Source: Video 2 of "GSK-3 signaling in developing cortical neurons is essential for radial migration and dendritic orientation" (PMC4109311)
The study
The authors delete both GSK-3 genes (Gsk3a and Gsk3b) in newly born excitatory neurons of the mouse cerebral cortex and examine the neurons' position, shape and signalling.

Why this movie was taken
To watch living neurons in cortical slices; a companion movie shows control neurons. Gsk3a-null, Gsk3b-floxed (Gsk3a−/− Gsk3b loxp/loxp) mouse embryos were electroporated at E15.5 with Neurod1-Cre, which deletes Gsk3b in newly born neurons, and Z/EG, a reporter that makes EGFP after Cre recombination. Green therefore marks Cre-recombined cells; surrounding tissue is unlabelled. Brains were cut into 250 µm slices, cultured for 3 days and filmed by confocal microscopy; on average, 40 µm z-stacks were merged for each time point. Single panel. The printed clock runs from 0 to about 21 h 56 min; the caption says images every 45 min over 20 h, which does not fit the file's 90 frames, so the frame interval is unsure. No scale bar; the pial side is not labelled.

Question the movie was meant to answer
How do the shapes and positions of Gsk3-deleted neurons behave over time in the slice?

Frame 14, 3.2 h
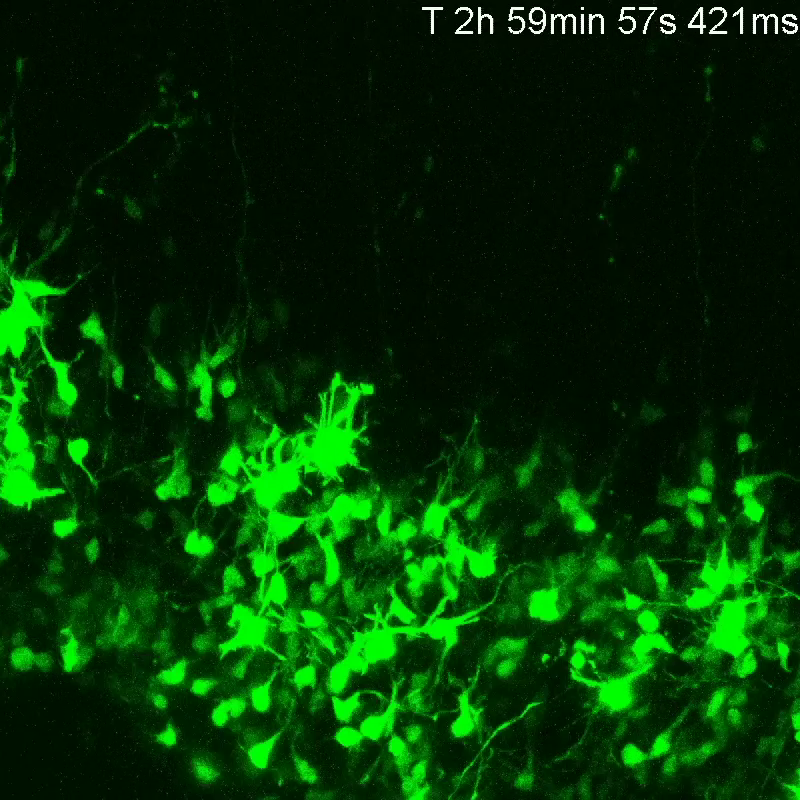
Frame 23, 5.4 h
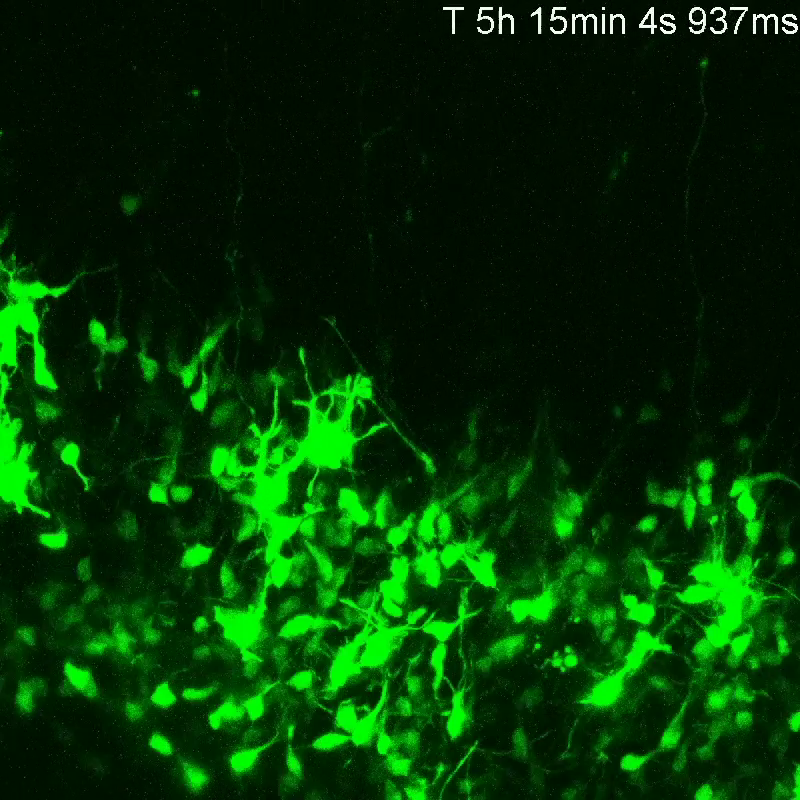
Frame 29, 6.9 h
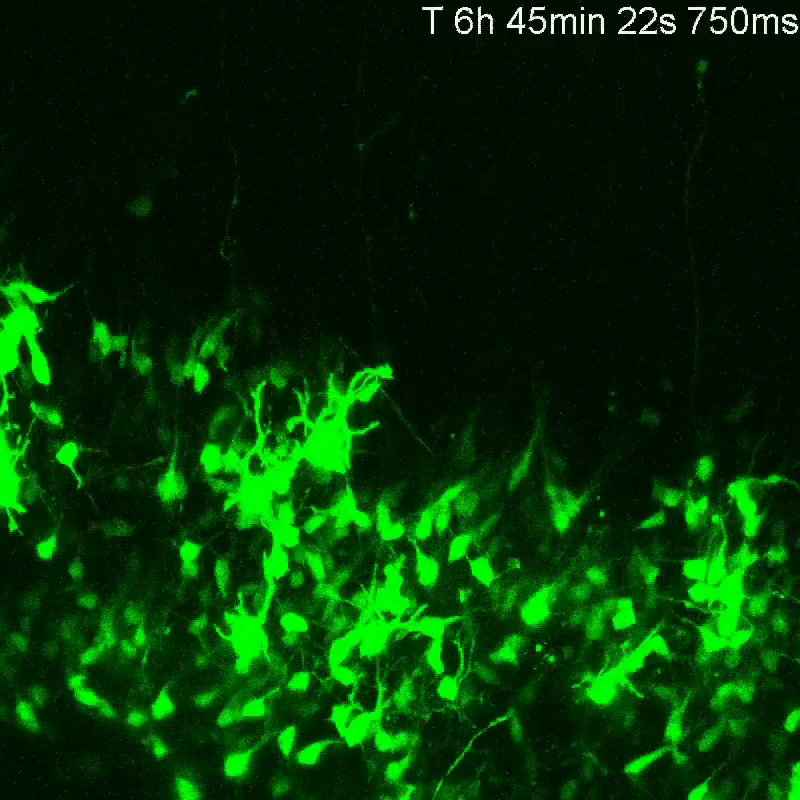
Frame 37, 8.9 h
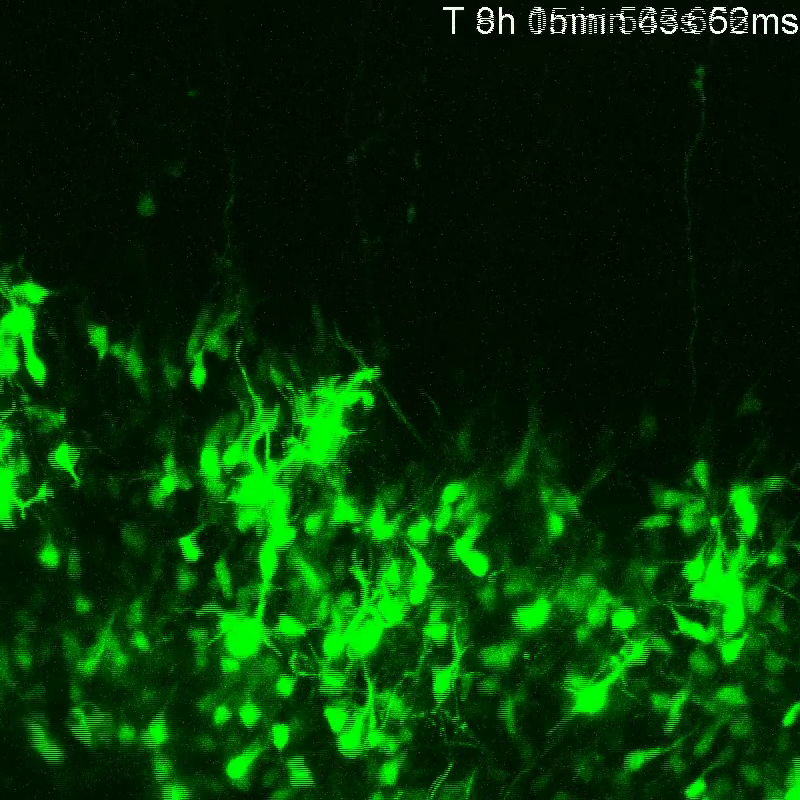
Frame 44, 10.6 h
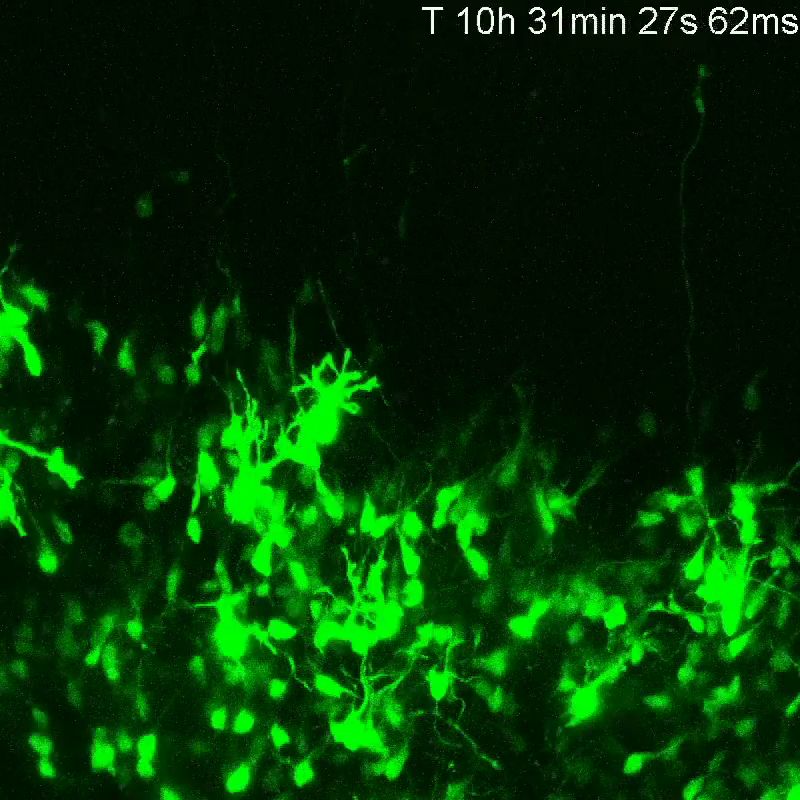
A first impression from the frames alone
One neuron may build a beaded terminal arbor far ahead of a soma that stays in the band. Seen: one thin fibre persists for most of the recording while parallel faint fibres fade. Its far end gains a growing group of beads or short twigs, clear from about 10 h. The shaft brightens after about 14 h, and its base meets a soma at the band edge. Known: a migrating neuron's leading process normally branches in the marginal zone only around the end of migration, when the soma has almost arrived. Inference: this neuron may anchor and arborise its leading process, as in early dendrite formation, without moving its soma. That would separate dendritic differentiation from translocation in a neuron probably lacking GSK-3. A labelled radial glial fibre with beads remains possible.

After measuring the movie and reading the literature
Beaded fibre grows above cells that stay put
In a slice of mouse cortex lacking GSK-3 in young neurons, one thin fibre running toward the presumed brain surface brightens, gains beads and lengthens over 22 hours while the labelled cell at its foot does not move up, but the film cannot show whether the fibre belongs to that neuron or to a supporting glial cell.

What cannot be shown comes first. The film does not establish which cell owns this fibre. Late in the film the shaft forks into a small ring around a dark oval, closed by a bead on top of a bright soma, while other processes pass beside and below; a ridge trace could not join them. There is no neuron or glia marker, no z-stack and no matched control.

What is seen is one fibre, 1 of 4 faint-fibre lanes measured in one mutant movie. It is present from the first frame, faint and hazy, and is followed through 30 real time points. Upper-shaft contrast rises unevenly from about 3 to 29 grey levels while an off-fibre path stays near zero and background stays flat. The beaded area grows from about 60 to 700 pixels, with clumps that slide and put out short twigs. The strip beyond the beads stays near control level until frame 45, although the shaft is by then easily detectable, and a continuation then appears from about 11 h. The fibre therefore probably lengthens, though a change in depth is not excluded.

Several measurements go against the first reading. The beads are not the end; the true tip passes under the clock. Relative to the shaft, bead area falls after frame 66, so late growth is mostly brightening, and clump number does not climb steadily. Only one neighbouring fibre clearly disappears. The candidate soma does not advance and shifts about 26 px deeper after drift correction, but overlapping cells make its identity an inference.

The likeliest source is the leading process of a neuron stuck in the band. The reporter favours neurons, and the source paper says most deleted neurons in the cortical plate make such processes and begin dendrites despite failing to migrate. A radial glial process remains a serious rival: it is straight and radial, branches near the pia and shows dynamic extensions.

GSK-3's role is untested. A control cell also carries a beaded, branched distal process, and the paper's P15 analysis finds significantly raised apical branching only near the soma.

The general idea, process growth uncoupled from soma movement, is already in the source paper and in NDEL1 and L1 studies. What remains new is a single time course, longer than the roughly two hours of branching described for normal neurons. Apparently the same fibre is visible, unmarked, in Figure 4E. Tracing the original stacks toward the ventricle would settle its identity.

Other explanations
1. Radial glial basal process (Cre in a progenitor, or leak): about 28%. For: straight, stationary, radial, with parallel faint fibres; seems to split round an unlabelled oval, and processes pass beside and below the soma; radial glia branch near the pia and show dynamic extensions. Against: Neurod1-Cre should favour newborn neurons; no continuous path to the ventricle; a fibre already spanning to the pia should have shown a distal part before 11 h, unless out of depth.

2. Leading process or axon of another labelled cell, for example a dim cell touching the fibre near y 430 (frames 81-87): about 12%. The soma claim would then be wrong.

3. Degenerative beading: about 3%. The x about 630 neighbour does fragment and vanish; this fibre stays continuous and brightens.

4. Focus or depth change as the whole explanation: about 2%. Frames 1-9 are hazy, so it probably contributes early; flat background and changing bead shapes argue against it alone.

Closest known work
Nearest: PMC4109311 (source; opened). Same: deep Gsk3-deleted neurons with long pia-directed processes and dendrite onset without migration. Left as new: the time course in one live fibre (beading, and a distal continuation from about 11 h).

PMC10776482 (opened): NDEL1 p.R105P neurons arrested in the intermediate zone with very long leading processes (151.9 versus 38.8 µm). Same: process growth separated from soma movement. Differs: gene, fixed measurement, no bead growth in passages read.

PMC3904877 (opened): L1-knockdown neurons, time-lapse, longer undulated leading processes and reduced soma movement. Differs: upper cortical plate, no distal bead cluster.

PMC10455361 (opened): the leading process branches into the marginal zone in about the last two hours of migration. Differs: normal neurons whose soma then arrives under the arbor.

PMC9974137 and PMC7822038 (opened): radial glial processes branch in the marginal zone; PMC7822038 adds dynamic extensions and that Gsk3 loss disturbs them. They support the main rival.

PMC5709915 (opened): Munc18-1 knockdown impairs radial migration though leading processes form.

PMC2976289: could not be opened. PMC3466444: search result only.

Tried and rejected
- Duplicate or blended frames as the source: rejected, 30 distinct time points.
- Drift: explains sideways movement only.
- Gain or background change: rejected, background flat.
- Growth as pure thresholding: partly upheld; a shaft-relative area grows to frame 66, then falls.
- Distal continuation present but too faint from the start: not supported for frames 18-45, when the shaft was detectable and the strip beyond was near control; frames 1-15 are too faint to tell.
- All parallel fibres fading: only the nearest clearly disappears.
- Ridge-filter trace of the shaft into or past the soma: inconclusive.
- First above-clock strip test: unusable because of the clock text; frame 1, where the clock is elsewhere, shows little beyond the tip (2.9 versus controls 1.4-1.9), but the shaft is too faint there to conclude.

